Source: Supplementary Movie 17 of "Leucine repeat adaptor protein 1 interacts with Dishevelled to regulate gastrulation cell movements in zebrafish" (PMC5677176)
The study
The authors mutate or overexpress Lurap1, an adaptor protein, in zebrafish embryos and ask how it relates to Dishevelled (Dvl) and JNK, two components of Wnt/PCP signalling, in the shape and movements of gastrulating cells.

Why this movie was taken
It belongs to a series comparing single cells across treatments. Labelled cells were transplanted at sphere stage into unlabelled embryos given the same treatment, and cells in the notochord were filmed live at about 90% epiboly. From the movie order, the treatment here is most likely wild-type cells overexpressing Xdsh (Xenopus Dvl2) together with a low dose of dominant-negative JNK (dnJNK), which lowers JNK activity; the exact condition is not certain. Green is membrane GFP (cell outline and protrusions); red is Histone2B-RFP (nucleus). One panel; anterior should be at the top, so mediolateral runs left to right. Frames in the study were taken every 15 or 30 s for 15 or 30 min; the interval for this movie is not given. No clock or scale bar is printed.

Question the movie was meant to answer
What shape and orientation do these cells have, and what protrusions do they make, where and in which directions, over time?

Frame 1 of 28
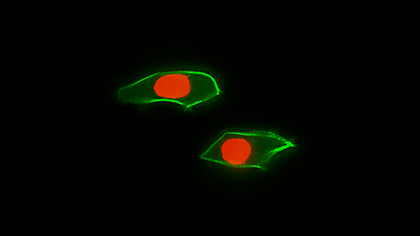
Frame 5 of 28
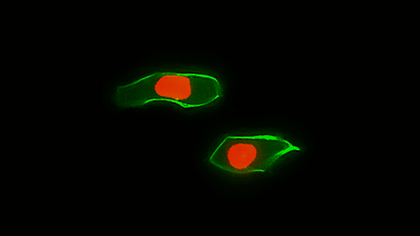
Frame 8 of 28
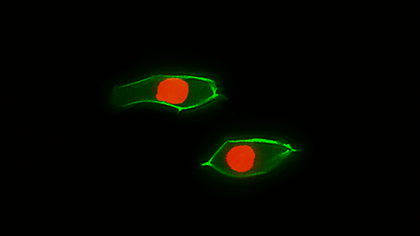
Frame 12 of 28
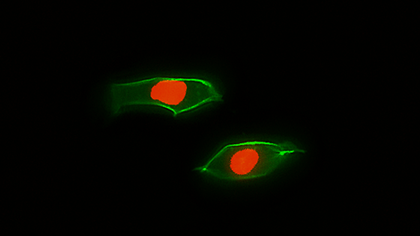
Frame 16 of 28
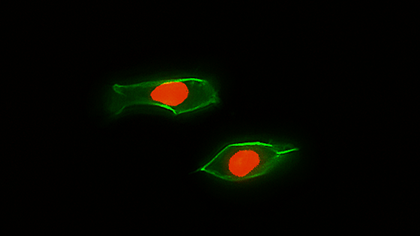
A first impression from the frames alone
Two separated cells start three protrusions together, all bordering the tissue between them. Within about two frames the posterior cell grows a strong inner spike, the anterior cell's blunt inner front becomes a pointed fan, and its posterior-side corner sends out a projection. The labelled cells do not visibly touch, and all three sites border the same unlabelled tissue. In the same interval the posterior cell's outer margin fills out. A local mechanical pulse, a rearranging neighbour or a shared signal could coordinate protrusion across cells, which the per-cell notes did not consider. Chance or a small focus change is also possible with one event.

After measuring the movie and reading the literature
One new spike, plus two recurring protrusions
In one pair of notochord cells about 25 micrometres apart, one cell grew a new spike just as two small protrusions on the other, which had already come and gone once, became prominent again; this single overlap is within what chance allows and is not evidence that the cells were coordinated.

The claim is that two separated notochord cells started three protrusions together around frames 7-10, all beside the tissue between them. The tests it needs (many separated pairs, visible neighbours, z-stacks) cannot be run here. What follows rests on one pair and one event.

One of the three starts stands. The posterior cell's inner tip is a plain corner at frame 6, shows a faint process at 7 and carries a bright spike at 8-9; its tip moves about 11 pixels outward in three frames and stays out. Because it persists and advances through later focus changes, I take it as a real protrusion.

The other two are returns. The anterior cell's front bears a fan at frames 2-4, loses it at 5 and has it again at 6-9; it is as narrow at frame 3 as at 8. The posterior-side corner has two small processes at frame 1, is smooth at 3-5, and sends one out again from 6, longest at 9. In the reader's favour, this second cycle is the stronger one at both sites. Against the idea of a signal confined to the gap, the posterior cell's outer tip also rises at frames 6 and 9. The 'filling out' of its outer margin leaves area unchanged and accompanies loss of sharpness.

Is the overlap surprising? With assumed onset counts, both anterior sites fall within two frames of a random spike onset in 8-33% of simulations, and within one frame in 3-16%, before allowing for frames chosen after looking. Across the movie the two cells' protrusion changes show no robust correlation, although one of six settings reached 4% of shifts, and a combined trace ranked 2 of 27. I had no positive control, so these tests are weak.

Other movies do not decide it. Lone labelled cells in movies 18 and 7 grow tip spikes. Movie 8's close cells show a weak correlation (r about 0.4; 0.22-0.31 after correction) that follows image sharpness. Movie 14's cells touch and barely protrude.

The paper describes movie 17 as rescued bipolar activity, shows this pair in Fig. 4p and pools protrusion directions in Fig. 5i. Nothing I read compares timing between cells; I did not view the Supplementary Fig. 9 image. The nearest other paper, PMC2223072, concerns boundary control of polarity, not onset timing.

My conclusion is ordinary, restless bipolar protrusion in this pair, with one coincidence sharpened by frame choice. Coordination is not supported, but not excluded.

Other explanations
1. Focus or tilt change revealing existing processes (contributing, ~30%, overlapping with the best explanation; sole cause of the spike ~5%). For: epifluorescence, no z-stack mentioned; posterior lower margin, and later the anterior cell, lose sharpness. Against: the spike persists and advances through later focus recovery, and it forms while the anterior lower edge is still fairly sharp (118, 106, 90 at frames 7-9). Not testable without z-stacks.
2. Local mechanical pulse, neighbour rearrangement or shared signal (~6%). For: rough timing at three sites; the stronger second cycle; unlabelled tissue in the gap. Against: two sites were already cycling; no jump of both nuclei together; no robust correlation. The spike points left and the front fan right, so they do not point at each other and 'the same tissue between' is only loosely true. Untested, because neighbours are dark.
3. Common whole-field effect (light, temperature, focus) on both cells (~5%). For: the posterior cell's OUTER tip also rises at frames 6 and 9 (its 5th and 4th largest rises), so the activity is not confined to the tissue between the cells. Against: mean green steady at 5.5-6.0; the outer tip spike was already long at frames 3-4 and its largest rises are at 18, 23 and 19.
4. Xdsh+dnJNK-specific synchrony: untestable; no separated wild-type pair was opened.

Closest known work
Nearest opened: PMC5677176 (source). Same cells and same bipolar mediolateral protrusions; it lacks only between-cell timing, which I cannot show to be real, so nothing established is left as new.
PMC2223072 (opened, passages): Xenopus chordamesoderm; the notochord-somite boundary and contact with different tissue give polarity information. Same: outside tissue can orient polarised cells. Differs: microtubule polarity, not protrusion onsets in separated cells.
PMC8553573 (opened, passages): actin imaging of Xenopus head and trunk mesoderm, with protrusions and mediolateral intercalation; no paired-onset analysis in the passages read.
PMC3198796 (opened by keyword; only reference-list text returned): nothing usable.
PMC3793869 and PMC6365057 (not opened; openings of abstracts only): Dishevelled at mediolateral protrusions; Frizzled7 in prechordal plate protrusion. Eight searches showed no title or abstract reporting such synchrony; this is a limited search.

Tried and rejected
Opened-mask protrusion length: finds posterior spikes, too coarse for the anterior sites. Top-hat wedge traces: good for the posterior spike; corner trace conflicted with the images. Whole-cell correlation in movie 17: no robust link, one setting of six at 4%. Movie 8: raw r 0.37-0.44 (about 4% of shifts at the two settings tested raw), reduced to 0.22-0.31 after removing sharpness and intensity (4-11% of shifts). Both cells' signals follow sharpness (0.37-0.52), so it is confounded; it is neither support nor a clean negative, and weak synchrony between touching cells is not excluded. A check crashed. Not done: positive control, separated wild-type pair, z information, viewing Supplementary Fig. 9. Frame interval unknown, so times are in frames.

